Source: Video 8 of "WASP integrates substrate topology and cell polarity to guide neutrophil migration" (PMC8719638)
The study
The authors use HL-60 cells, a human neutrophil-like line differentiated with DMSO, to ask what the actin regulator WASP does in cell migration. They image tagged WASP and compare wild-type cells with CRISPR WASP-knockout lines.

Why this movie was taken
It compares the two genotypes on a textured surface; a companion movie uses flat substrates. Left panel, wild type; right panel, WASP KO (which knockout clone is not stated). Cells are on fibronectin-coated substrates with 800 nm parallel ridges, which run horizontally (x axis). Transmitted light is in grey; nuclei are labelled with NucBlue for tracking and appear to be the green spots. Magenta circles are probably the tracking software's detections. Overlaid lines are trajectories of cells tracked for at least half the movie; line colour represents frame number. Cells were left for 1 h before filming, at 37°C in 5% CO2. One frame every 45 s for about 1 h; clock in min:s. Scale bar stated as 10 µm.

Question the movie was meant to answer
How do wild-type and WASP-knockout cells move on a ridged substrate, and does their movement differ?

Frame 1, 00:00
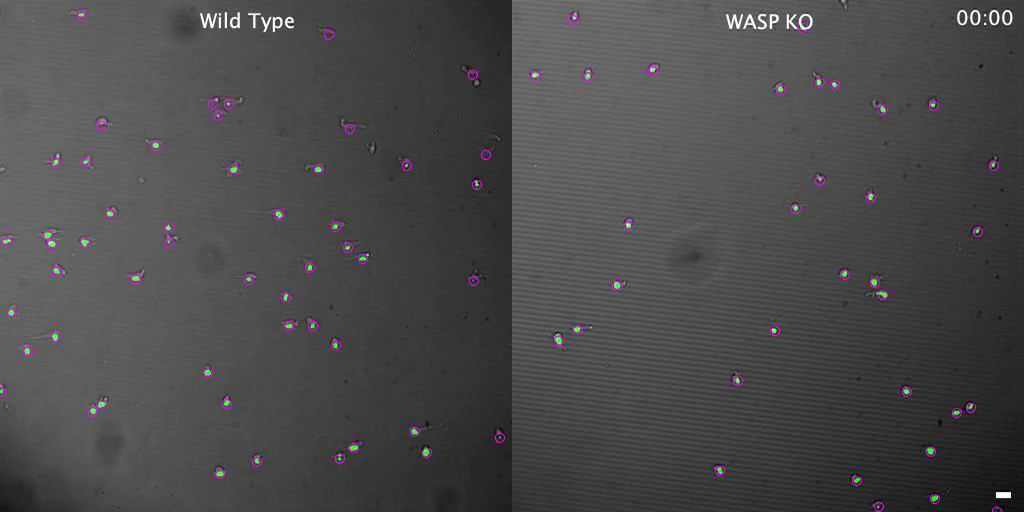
These neutrophil-like HL-60 cells crawl by amoeboid movement: branched actin, nucleated by Arp2/3, pushes the front forward while myosin contraction pulls in the rear. In neutrophils, the WAVE complex is the main Arp2/3 activator in the broad leading edge. WASP, activated by Cdc42 and phosphoinositides, also turns on Arp2/3, and work in other systems links WASP-family proteins to inwardly bent membrane. Ridges 800 nm across are much narrower than a cell, so they probably indent its underside and could offer WASP such sites, as well as a direction to follow (contact guidance). The experiment asks whether cells without WASP can still read and use that topography.

After an hour on fibronectin, both genotypes have cells settled on the surface, as scattered, mostly single cells, so neither looks grossly unable to attach. Many wild-type cells are already polarised, with thin processes often lying along the ridge axis, which suggests that they sense the texture. These could be trailing tails or exploratory protrusions; one frame cannot say. Most knockout cells look compact, though a few also carry processes along the ridges, so loss of WASP does not abolish elongation. Fewer knockout cells are in view, which may only reflect plating. No tracks exist yet, so speed and directionality remain unknown.

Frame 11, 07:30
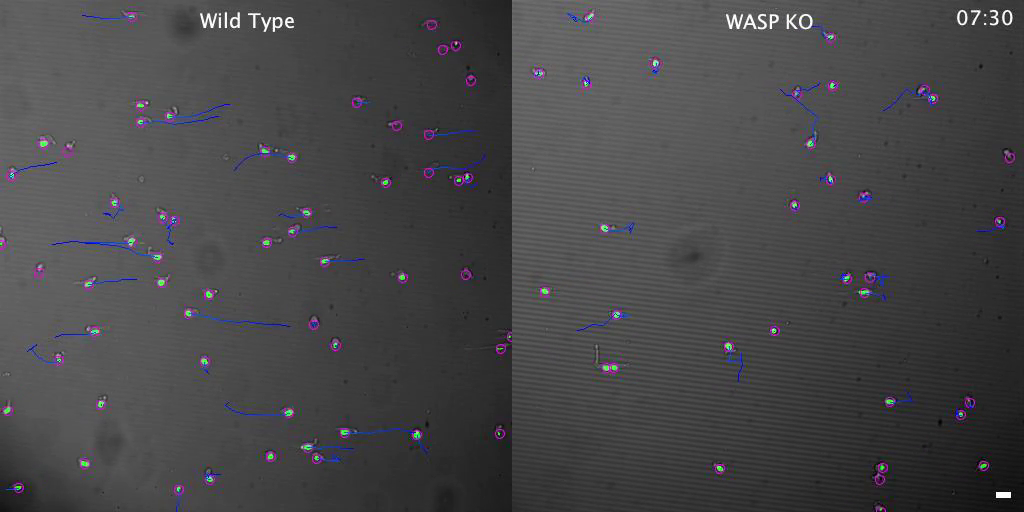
Wild-type cells are now crawling along the ridges: many have made long, fairly straight runs, in both directions along the axis. The ridges therefore seem to set an axis of travel, as in contact guidance, without choosing which end leads. Two cells set off obliquely, then curve onto the ridge axis, as if the texture steers an already moving front. The fastest covers roughly 70 µm, or 9–10 µm/min. Thin processes lie along the ridges both behind and ahead of moving cells, so some are tails while others are narrow protrusions that a front lays along the texture. Guidance is incomplete, since some wild-type cells barely move or cross the ridges.

Knockout cells still move, so WASP is not essential for migration; WAVE probably still drives protrusion. One, without a displayed track, even runs about 49 µm along the ridges (6–7 µm/min). Yet most move less and on more crooked paths, with typical progress of about 1.7 µm/min against 4 in wild type, and a few cut across the ridges. Perhaps, without WASP, ridge-indented membrane recruits less Arp2/3-built actin. A general loss of speed or persistence remains possible, which the flat-substrate movie could test.

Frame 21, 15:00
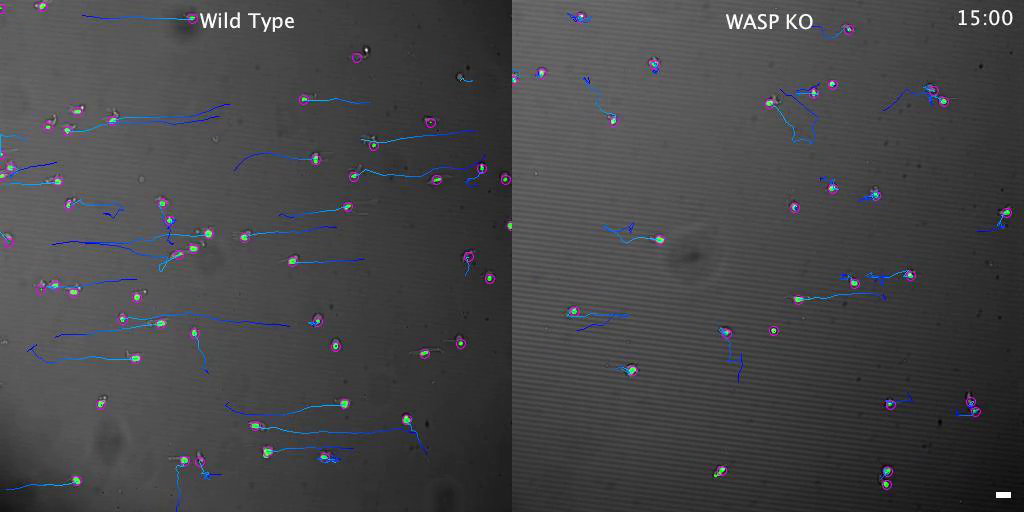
Wild-type cells are holding their polarity while the ridges keep their fronts aligned: most movers extend earlier runs along the same axis and direction. Cells that curved onto the axis have stayed on it, which supports steering. Two cells travelling oppositely meet, pass closely and each continue, so this encounter did not reset either front. Exceptions remain: one wild-type cell backtracks off-axis then advances again, another creeps across the ridges, and some barely move.

Knockout cells can follow ridges too. One runs about 45 µm along them (roughly 6 µm/min), so WASP is not strictly needed for fast or aligned travel. Yet such runs are rarer. One knockout cell reverses along the axis, another loops round in a U, a third travels obliquely across the ridges, and several stay nearly in place. Unreliable orientation and shorter-lived fronts both seem involved; WASP probably helps stabilise actin assembly at ridge-bent membrane, but no actin is visible here.

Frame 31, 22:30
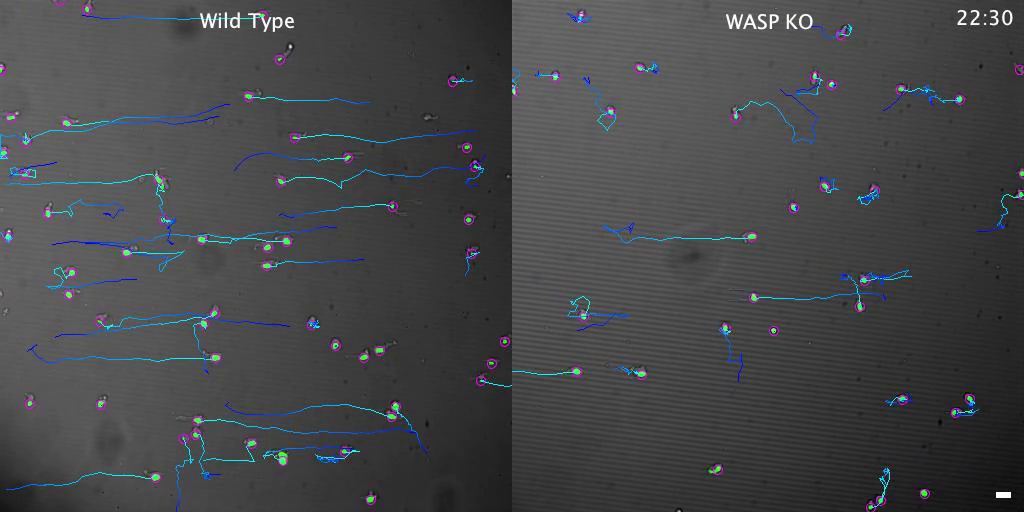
Wild-type fronts are still mostly stable and aligned with the ridges. One cell runs about 70 µm along them in this interval, near 9 µm/min, and others extend earlier runs. Contact now interrupts some travel: an aligned cell stalls for a few minutes on meeting one crossing the ridges, perhaps through obstruction or contact-induced retraction, but two oncoming cells separate quickly after their nuclei overlap (passing or rebounding cannot be told apart). One wild-type cell reverses and runs back along the axis; another winds off it.

Knockout cells can match that speed: one covers about 64 µm along the ridges (8–9 µm/min), and another enters and runs at a similar rate. This weakens a general speed defect and suggests that WAVE-driven or other actin assembly can power an aligned front once established. Other knockout cells loop, double back or cross the ridges, so WASP probably makes alignment more reliable, without being indispensable.

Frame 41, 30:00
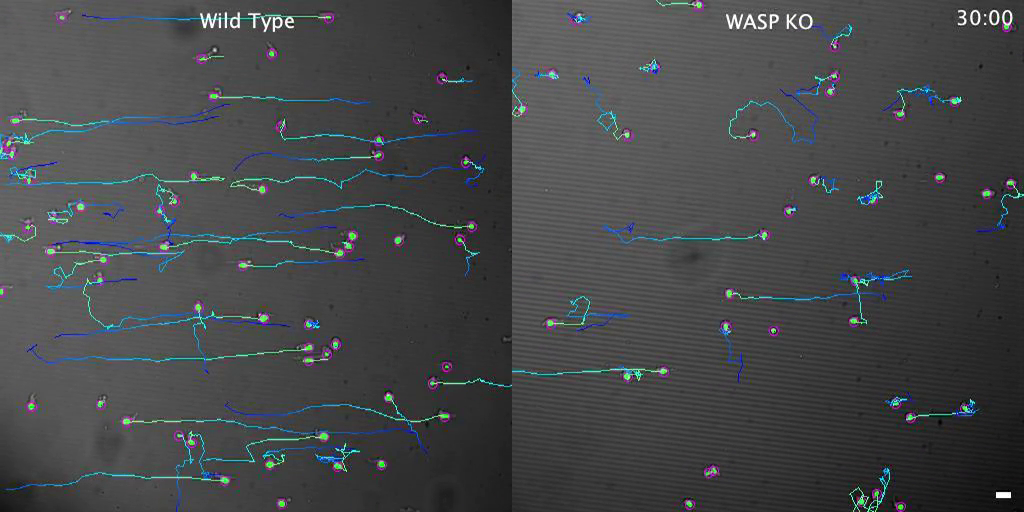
Most wild-type runners keep a stable front along the ridges. One covers about 62 µm more (8 µm/min) and reaches a cluster still moving; another is held for about two minutes against a neighbour, then resumes and also reaches a group. Several others extend earlier runs. Guidance can still fail: one long-aligned cell curves off the axis and crosses the ridges, and another turns off at the end of its run. Two oncoming wild-type cells stay in contact for about two minutes, then part quickly. Their tracks show both reversing, as if contact reset polarity, but a swap of identities while passing would look the same.

In the knockout, two previously fast aligned cells falter: one advances briefly then stalls, the other slows to about 2 µm/min without leaving the axis. Here the front weakens rather than misorients, so WASP may help sustain aligned protrusion, perhaps by renewing actin at ridge-bent membrane. It is not indispensable: one knockout cell runs about 60 µm along the ridges, pausing at a neighbour, and an untracked one enters and runs about 55 µm (7 µm/min), carrying thin processes ahead of its nucleus along the ridge axis. Others complete U-turns or stay put.

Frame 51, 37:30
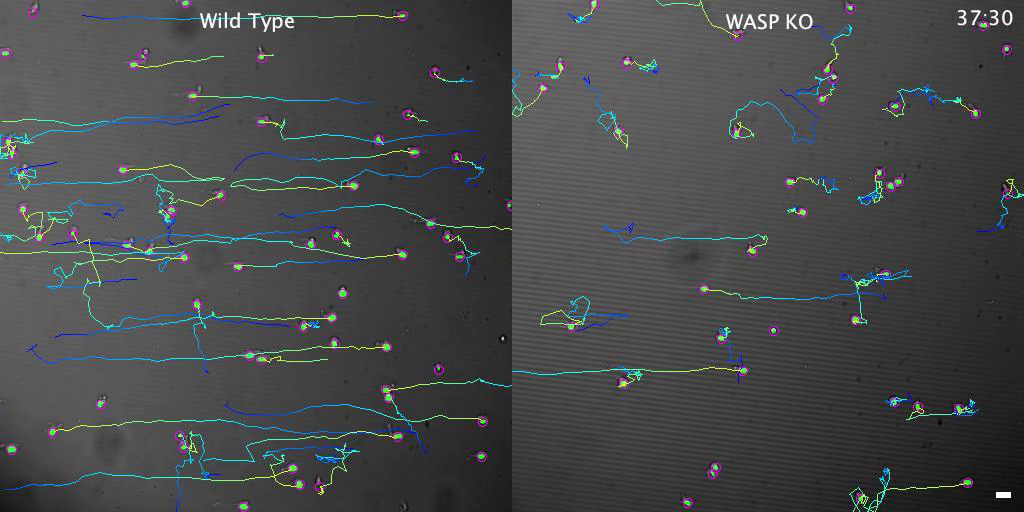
Wild-type cells are still sustaining front–rear polarity along the ridges for tens of minutes, and it survives several contacts. A runner that had reached a group passes through and continues another 43 µm in the same direction, and a second overlaps a near-stationary neighbour and then moves on (53 µm in all, about 7 µm/min). The two cells that parted after their encounter both keep their outgoing directions, which shows stable fronts but not whether they rebounded or swapped identities. Contact can still halt a cell: another slows beside a stationary one. The cell that left the axis keeps crossing the ridges.

In the knockout, the earlier stalled runner hooks back off the axis, suggesting that a weakened front left room for a new one. The other faltering cell stays slow but aligned, and a U-turning cell closes its loop. Yet one runner continues about 53 µm and another leaves a group to run roughly 60 µm along the ridges. Two untracked knockout cells also meet and travel on together along them, the follower covering about 60 µm (8 µm/min). WASP therefore probably makes aligned polarity more reliable rather than possible.

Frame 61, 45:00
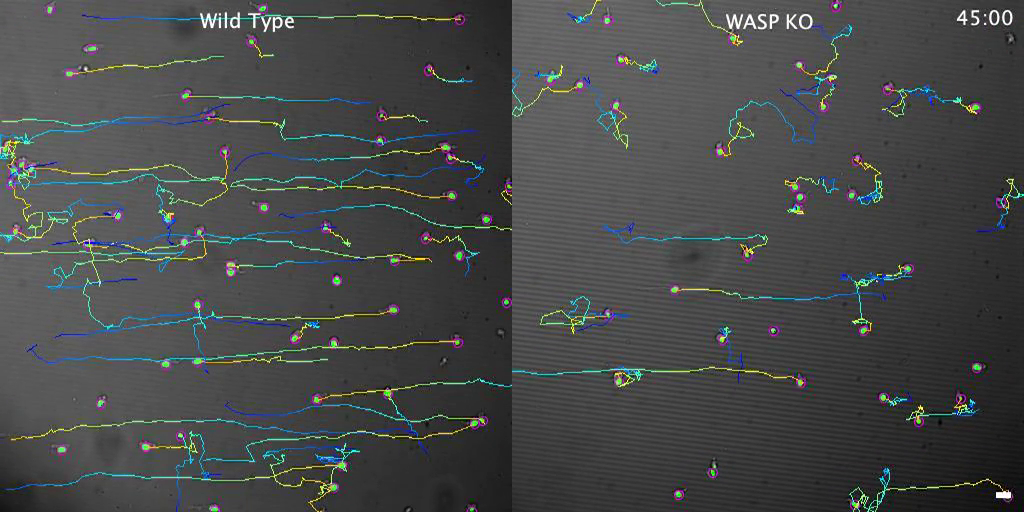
Wild-type polarity remains persistent, and guidance appears able to recapture a strayed front: the cell that had been crossing the ridges bends back and travels about 30 µm along them. One runner covers another 65–70 µm (about 9 µm/min), and others add 40–50 µm. Contact has mixed outcomes. One cell leaves a nearly stationary neighbour and keeps its direction. Another meets an oncoming cell, and after a brief overlap the two separate quickly; its track reverses, but rebound and swapped identity are again indistinguishable. Guidance still lapses, as one long runner slows and turns across the ridges.

Knockout behaviour is mixed rather than uniformly fading. One aligned cell advances about 40 µm, then nearly stops in the last two minutes, and the fast cell that left a group now makes about 4 µm/min. But from the pair travelling together, one untracked cell goes ahead and covers about 62–65 µm along the ridges (8–9 µm/min), as fast as most wild-type runners, while its partner lags. The cell that closed its loop moves off again, roughly along the axis. Knockout cells can thus rebuild or sustain a strong front, so WASP probably affects how often fronts hold rather than setting a limit on them.

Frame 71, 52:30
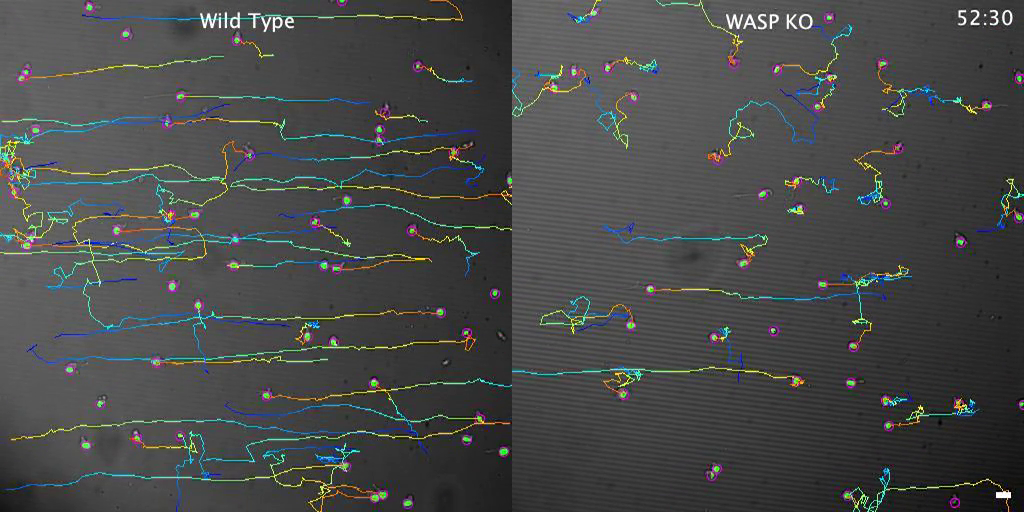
Wild-type fronts still favour the ridge axis, but many are slowing: typical progress is about 1.9 µm/min, against about 4 in the opening minutes, and several long runners add only 30–40 µm. Fast cells leaving the field may exaggerate this, and one cell still covers about 64 µm (8–9 µm/min). Guidance recovers after a turn: a cell that had turned across the ridges goes back along the axis for about 55 µm. Another long runner stops and hovers at the end of its track; the tight loop there is partly uncertain, because its nucleus is lost in some detections.

The knockout does not share this slowing, having been slow throughout. One aligned runner stays stalled, another creeps about 16 µm, and others arc, loop or cross the ridges. Yet an untracked knockout cell runs about 84 µm along the ridges (11 µm/min), faster than any wild-type run so far, and a tracked one covers nearly 60 µm. A third, paused between neighbours, pushes a thin process about 30 µm along the ridges within three minutes, and its nucleus then moves off the same way. Without WASP, cells can therefore still make and follow ridge-aligned protrusions, so WASP probably governs how often they do so.

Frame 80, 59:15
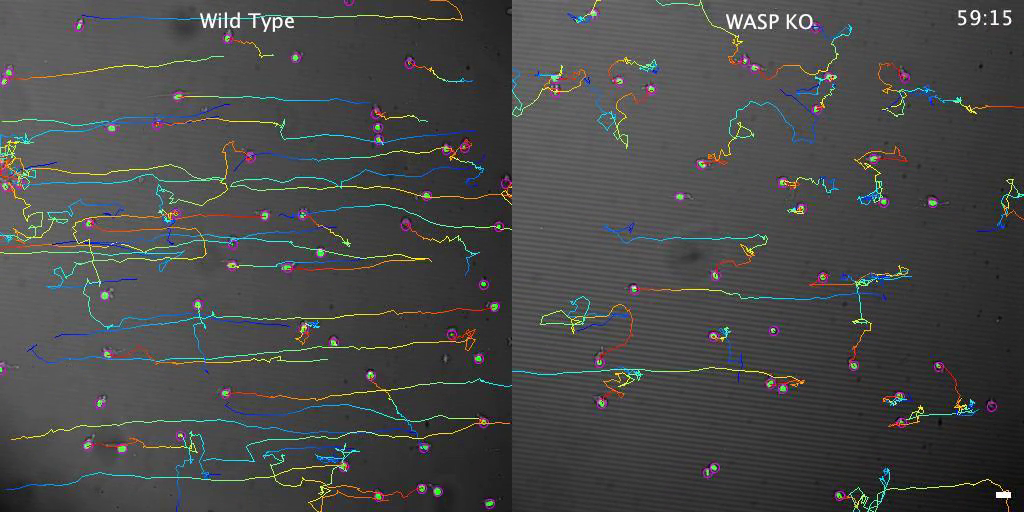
Wild-type fronts that are still moving keep following the ridges to the end: one tracked cell covers about 48 µm (7 µm/min), and an untracked one runs some 54 µm (8 µm/min), both along the axis. Another slides past a neighbour and continues, and several long-lived runners add only 27–36 µm. More than a third of wild-type cells away from the field edges now barely move, so late arrest is common even with WASP, whether through crowding, adhesion or fading drive.

Knockout cells more often steer off the texture. One arcs roughly 32 µm across the ridges, another leaves a group obliquely, and others bend or stay put. Of the two former aligned runners, one hardly advances and the other backs up about 17 µm; the recent 60 µm runner also stops and turns back. Yet the untracked long-distance knockout cell runs a further 55 µm along the ridges (8 µm/min), behind a thin leading process, and a tracked one leaves the field along them, so guidance without WASP remains possible.

Across the hour, WASP loss seems to make ridge-aligned polarity less frequent and less persistent, probably through weaker actin assembly at ridge-bent membrane. That mechanism, and clone or plating effects, cannot be tested here.

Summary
These neutrophil-like cells crawl by pushing out an actin-driven front, nucleated largely by Arp2/3, and pulling in the rear. Already polarised at 00:00, wild-type cells had long runs along the ridges by 07:30, in both directions, so the texture set an axis rather than a heading. Many kept their polarity for tens of minutes: one travelled about 285 µm along the ridges by 45:00, and a strayed cell was seen crossing them at 30:00 and realigned by 45:00. Knockout cells moved too, but more often wandered, looped or crossed the ridges. A minority ran long and straight, usually at up to 8–9 µm/min and once at 11 µm/min (45:00–52:30); several of these had no displayed track. Wild-type progress fell late, from about 4 to under 2 µm/min, perhaps partly because fast cells left the field, whereas knockout progress stayed near 1–2 µm/min throughout. A companion movie shows WASP gathering on 200-nm beads under the cell front, so it probably also supports actin assembly where ridges indent the membrane, but neither actin nor WASP is visible here.

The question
Wild-type cells mostly migrate persistently along the ridges; WASP-knockout cells migrate, but fewer align and their paths are shorter and more tortuous. Of cells moving more than 12 µm in 7.5 min, about 87% of wild-type but 54% of knockout displacements lay within 20° of the axis (22% expected by chance), so some guidance survives. The contrast is already evident at 07:30–15:00 and clear at 30:00 and 45:00. On flat substrate (the companion movie) the two genotypes look alike: both wander with no preferred axis and cover about 20 µm in 15 min. On ridges the wild type covers about 39 µm and the knockout 14. The knockout therefore mainly fails to gain from the ridges, rather than losing persistence generally, although it is somewhat slower on both surfaces. One field per genotype and surface, an unstated clone and unequal cell numbers limit generality. The track-length filter hides some fast cells, including the fastest knockout runners.

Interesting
1. One knockout cell stayed aligned all hour while its progress fell from about 6 to 2 µm/min after 15:00. Holding direction and driving speed may be separable, with ridges confining a weakening front. Confidence is low (one cell). Imaging actin and WAVE at the front, with longer tracking and added WASP rescue, would test this.

2. Wild-type contacts had mixed outcomes: some cells passed neighbours and kept direction, some stalled, and some oncoming pairs appeared to reverse. Contact may reset polarity only when fronts collide directly. Mixed outcomes are fairly certain; reversal is not, because tracks may swap identities. Mixing two differently labelled populations and imaging faster would settle it.

3. Some knockout cells laid thin processes ahead of the nucleus along the ridges, one about 30 µm long, before moving that way (22:30–30:00 and 45:00–52:30). Ridge-aligned protrusion may thus survive without WASP, and what fails may be how often it forms or becomes the dominant front. The processes are clearly seen; their actin content and their frequency in each genotype are unknown. Imaging actin and membrane at a few seconds per frame, and counting them in both genotypes, would test this.

